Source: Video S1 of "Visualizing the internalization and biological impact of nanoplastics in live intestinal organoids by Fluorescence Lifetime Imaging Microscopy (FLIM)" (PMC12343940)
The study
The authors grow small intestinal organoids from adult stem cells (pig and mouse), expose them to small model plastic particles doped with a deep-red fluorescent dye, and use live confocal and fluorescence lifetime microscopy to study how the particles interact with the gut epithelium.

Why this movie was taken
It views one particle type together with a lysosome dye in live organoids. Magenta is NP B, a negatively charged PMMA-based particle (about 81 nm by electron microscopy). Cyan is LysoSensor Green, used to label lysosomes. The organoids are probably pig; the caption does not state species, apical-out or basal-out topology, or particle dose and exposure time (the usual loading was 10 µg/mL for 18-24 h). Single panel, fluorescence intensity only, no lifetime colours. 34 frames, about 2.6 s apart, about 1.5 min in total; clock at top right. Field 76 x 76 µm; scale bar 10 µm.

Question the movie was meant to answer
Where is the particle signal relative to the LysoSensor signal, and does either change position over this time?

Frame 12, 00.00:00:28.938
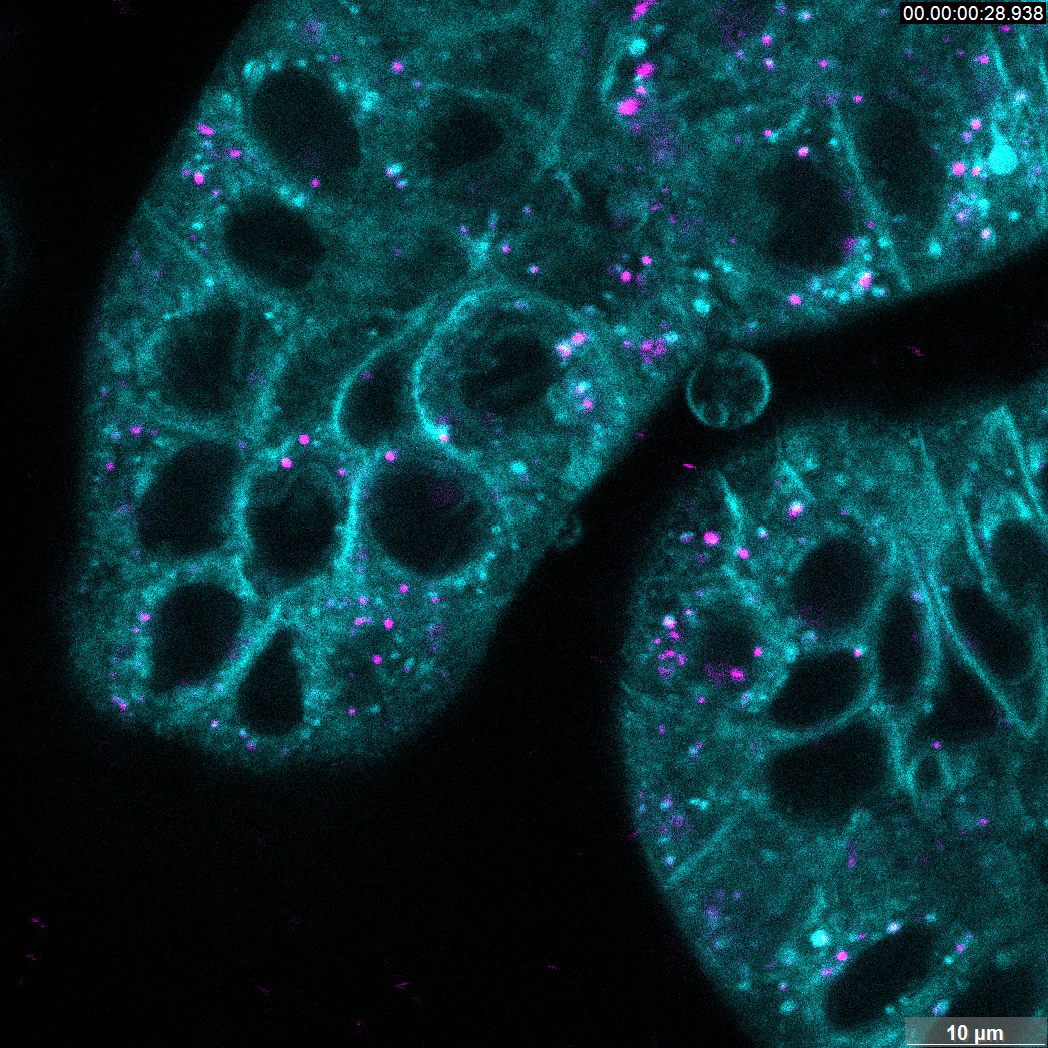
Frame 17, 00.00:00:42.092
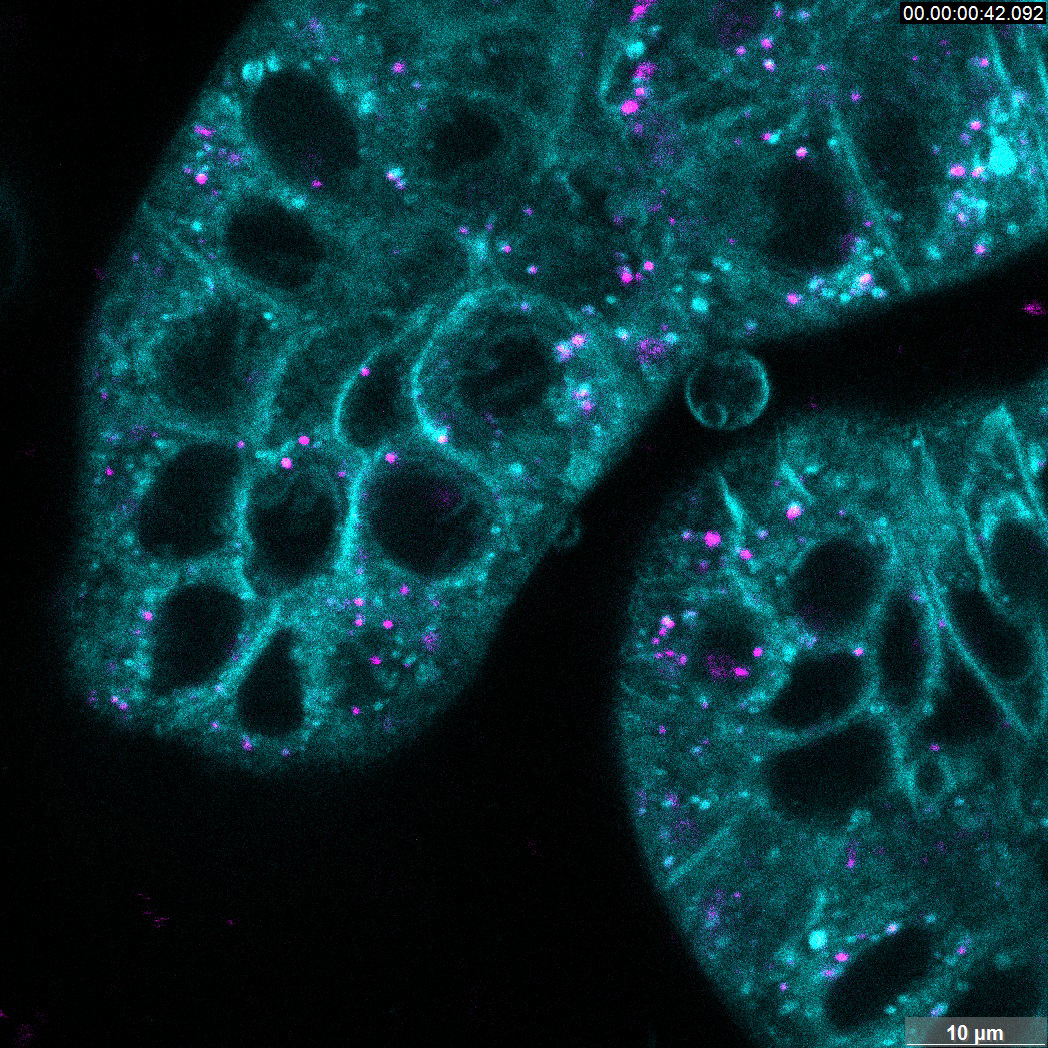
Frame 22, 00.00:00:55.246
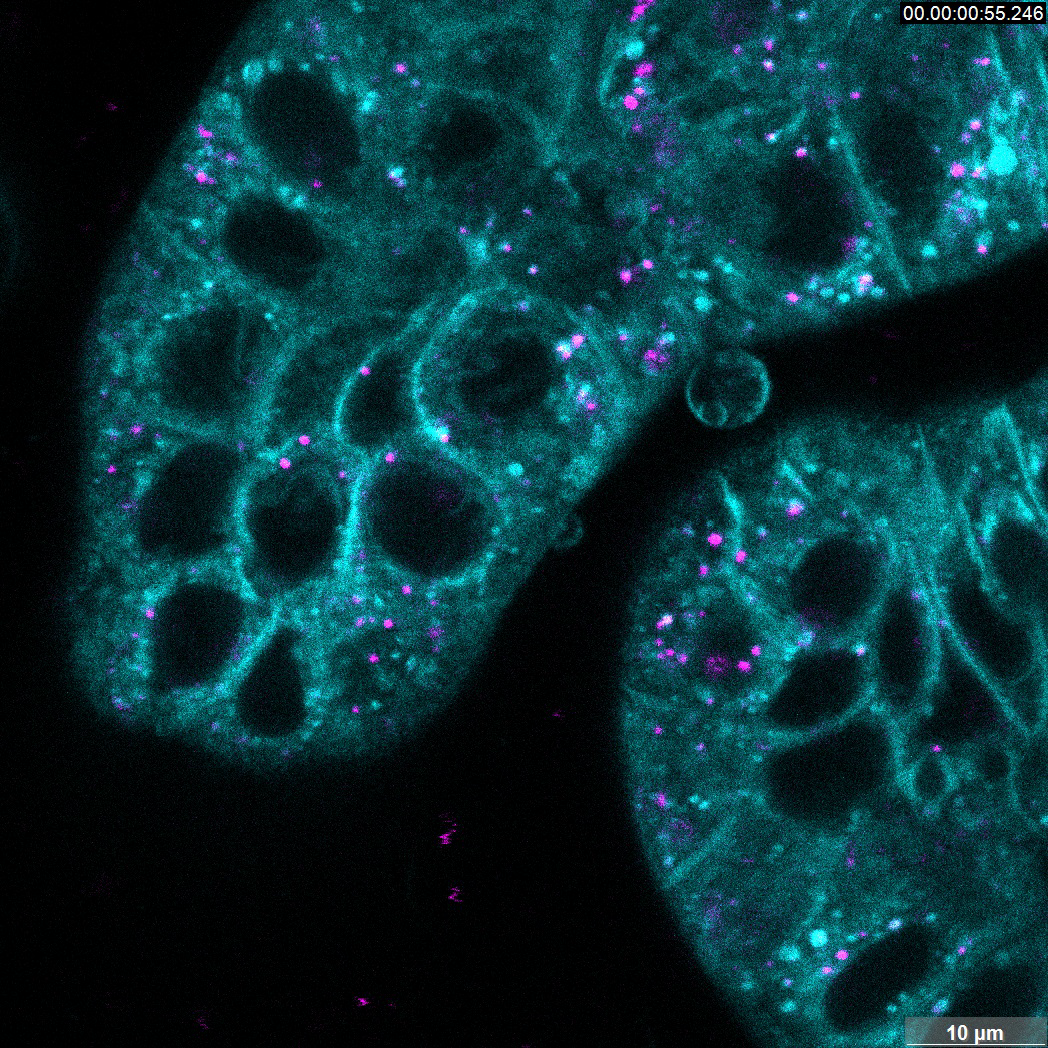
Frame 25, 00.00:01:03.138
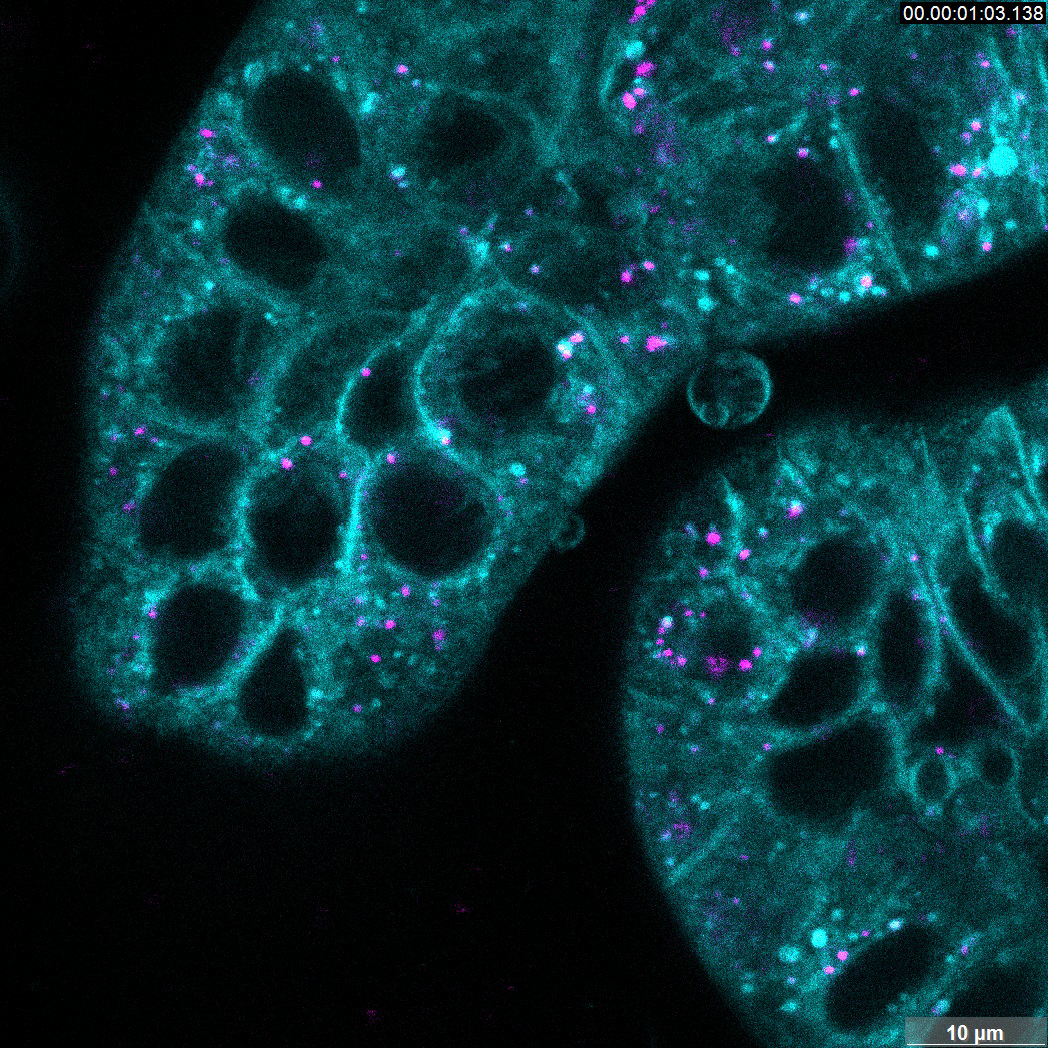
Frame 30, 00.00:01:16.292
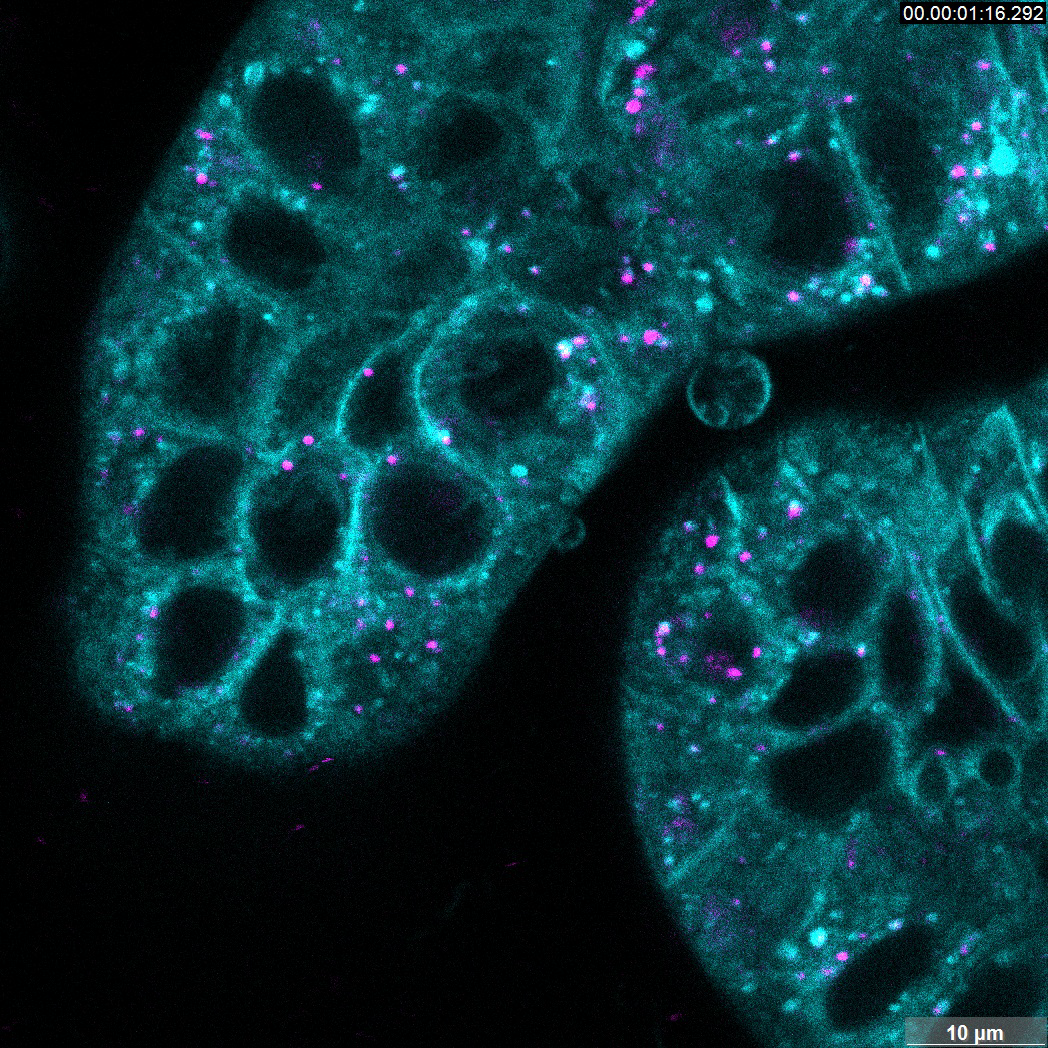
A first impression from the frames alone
NP B occupies two physical states: tight spots and grainy, possibly fluid-filled compartments. Most NP B forms tight spots, but a few sites are patches nearly 2 µm wide with a speckle that looks different from frame to frame. Free particles in the medium break into streaks because they move during the scan, so speckle inside a patch may mean particles diffusing within a fluid lumen, whereas tight spots would be packed or immobilised particles. If so, the sphere-side change would be a reversible switch between mobile and packed particles in one large endosome. Neither patch gains visible LysoSensor, which fits a weakly acidic macropinosome or early endosome. Clusters of small vesicles, or an out-of-focus cluster with shot noise, could look the same.

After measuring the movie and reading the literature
Grainy plastic patches are probably vesicles, not fluid
Two wide grainy patches of plastic signal in live gut organoids are real, but their grain partly persists from one frame to the next and shows no strong scan streaks, so most of the plastic in them is not swimming freely and is more likely held in blurred or bunched vesicles.

What would decide this is missing: there is no z-stack, membrane marker or fast scan. A minority of freely moving particles therefore cannot be excluded.

The first reader saw wide, grainy patches of plastic signal and read them as particles swimming in a fluid-filled endosome. Both named patches are there. Beside the sphere, a saturated spot widens to about 3 µm2 in frames 12-24 and is tight again at frame 25; this happens once, at one of the two sites. Their grain exceeds photon noise in every frame tested, and also exceeds that of a smooth patch elsewhere in the movie.

If most particles swam freely, they would streak along the scan line, as free particles in the medium do (ratio 2.89). The patches give 1.17 and 1.23; ordinary vesicle spots give 1.11. Free swimming would also wipe the pattern between frames. Instead correlation after 2.6 s is 0.71 and 0.66, against 0.50 and about 0.39 for noise on the same outline; after 10 s the first patch is almost at its null (0.54) and the second is not (0.57). Simulations exclude a single fast population and point to vesicle-like mobility, about 0.003-0.006 µm2/s, within the published organelle range. However, mixtures with 10-20% fast particles look much the same, and both ratios are slightly above 1.

So what is seen is that most material in 2 of 2 patches moves slowly. The cause is inferred. One option is defocus: in the second movie, some saturated spots blur into wide discs when the focus changes (2 of 6 below the threshold, a third nearly; one with a clear ring in its profile), and the sphere-side patch at frame 14 resembles that one. The other is a bunch of small vesicles: the patches are lumpier and less persistent than nearly all blurred patches in that movie, and the first shows three lobes. I cannot separate these and give them about equal weight. A single compartment with fixed or gelled particles is less likely but open.

A third patch first appeared to favour fluid (ratio 4.19), but this came from a near-zero denominator; it is smooth haze and uninformative.

LysoSensor does not gather at the sphere-side patch while it is grainy; the later rise goes with a separate body nearby. This does not identify an early endosome.

The paper reports mobile vesicles with partial lysosome overlap, and its Figure S8 shows this same field without comment on the patches. Particle motion inside vesicles has been studied elsewhere by FCS. The two-state claim is not supported and interest is low.

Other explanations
1. All or most particles freely diffusing in a fluid lumen: about 4%. Against: a single mobile population with D of 1 or more gives a ratio of 1.58 or more; D of 0.03 or more loses persistence. For: width, no LysoSensor gain.
2. One large compartment with particles stuck to its membrane or in gel, with or without a small mobile fraction: about 14%. Fits the ratio and persistence. Against: no limiting membrane seen. Green inside P1 is lower than around it (68 against 92), but it was equally low when the spot was tight.
3. Photon noise on a featureless blur: about 1% for P1 and P2.
4. Whole-field focus drift: about 3%. Field green sharpness 6.9-7.1 throughout; upper tiny neighbour and LysoSensor body stay sharp, though the small spot to the left dimmed by about a third.
5. Reversible packing/unpacking: a form of 1 or 2. P1 summed signal fell to about half and recovered, but the tight state is clipped at 255, so conservation is not testable.

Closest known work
PMC12343940 (source, read in part): same movie; mobile NP vesicles with partial lysosome overlap; no two-state claim.
PMC13656738 (opened; nearest): FCS in HeLa cells separates particle diffusion inside a vesicle from vesicle motion, including polystyrene beads. Same: the idea of particles moving within vesicles. Differs: point FCS, no packed/mobile switch, no organoid, not PMMA.
PMC9323805 (opened): fast raster correlation in lysosomes and granules; organelle mobility 10^-3-10^-2 µm2/s; fast scanning needed for cargo. Differs: small tracers and quantum dots in cultured cells.
PMC3637372 (search listing only, not opened): live imaging and FRAP of nanoparticles in cells.
Left as new: nothing established; only an untested possibility of a minority of mobile particles in 2 patches.

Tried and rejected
Photon noise alone for P1/P2: rejected. Fully mobile single population: rejected; a minority mobile fraction: could not be rejected.
A census of S1 first flagged a third patch (P3, x663 y143, frames 1-20) with ratio 4.19 and persistence 0.38, which would have spoken for fluid. Rechecked: its lag-2 covariances are near zero, so the ratio is a small-denominator effect; lag-1 along-minus-across is -32 to 43 (no streaks), persistence 0.40 against noise-only 0.32. One of four lag intervals just excludes zero (2 to 55). P3 looks like smooth haze: neither blur nor many dim mobile particles can be told apart, so my conclusion is not extended to it.
S2 'defocused ring' claim narrowed after the census and after trackers D jumped and B, C showed no clear ring in the profile.
First simulation too bright, redone. A check returned nothing; rerun as 16. Duplicate frames, bleaching, drift: none of note.

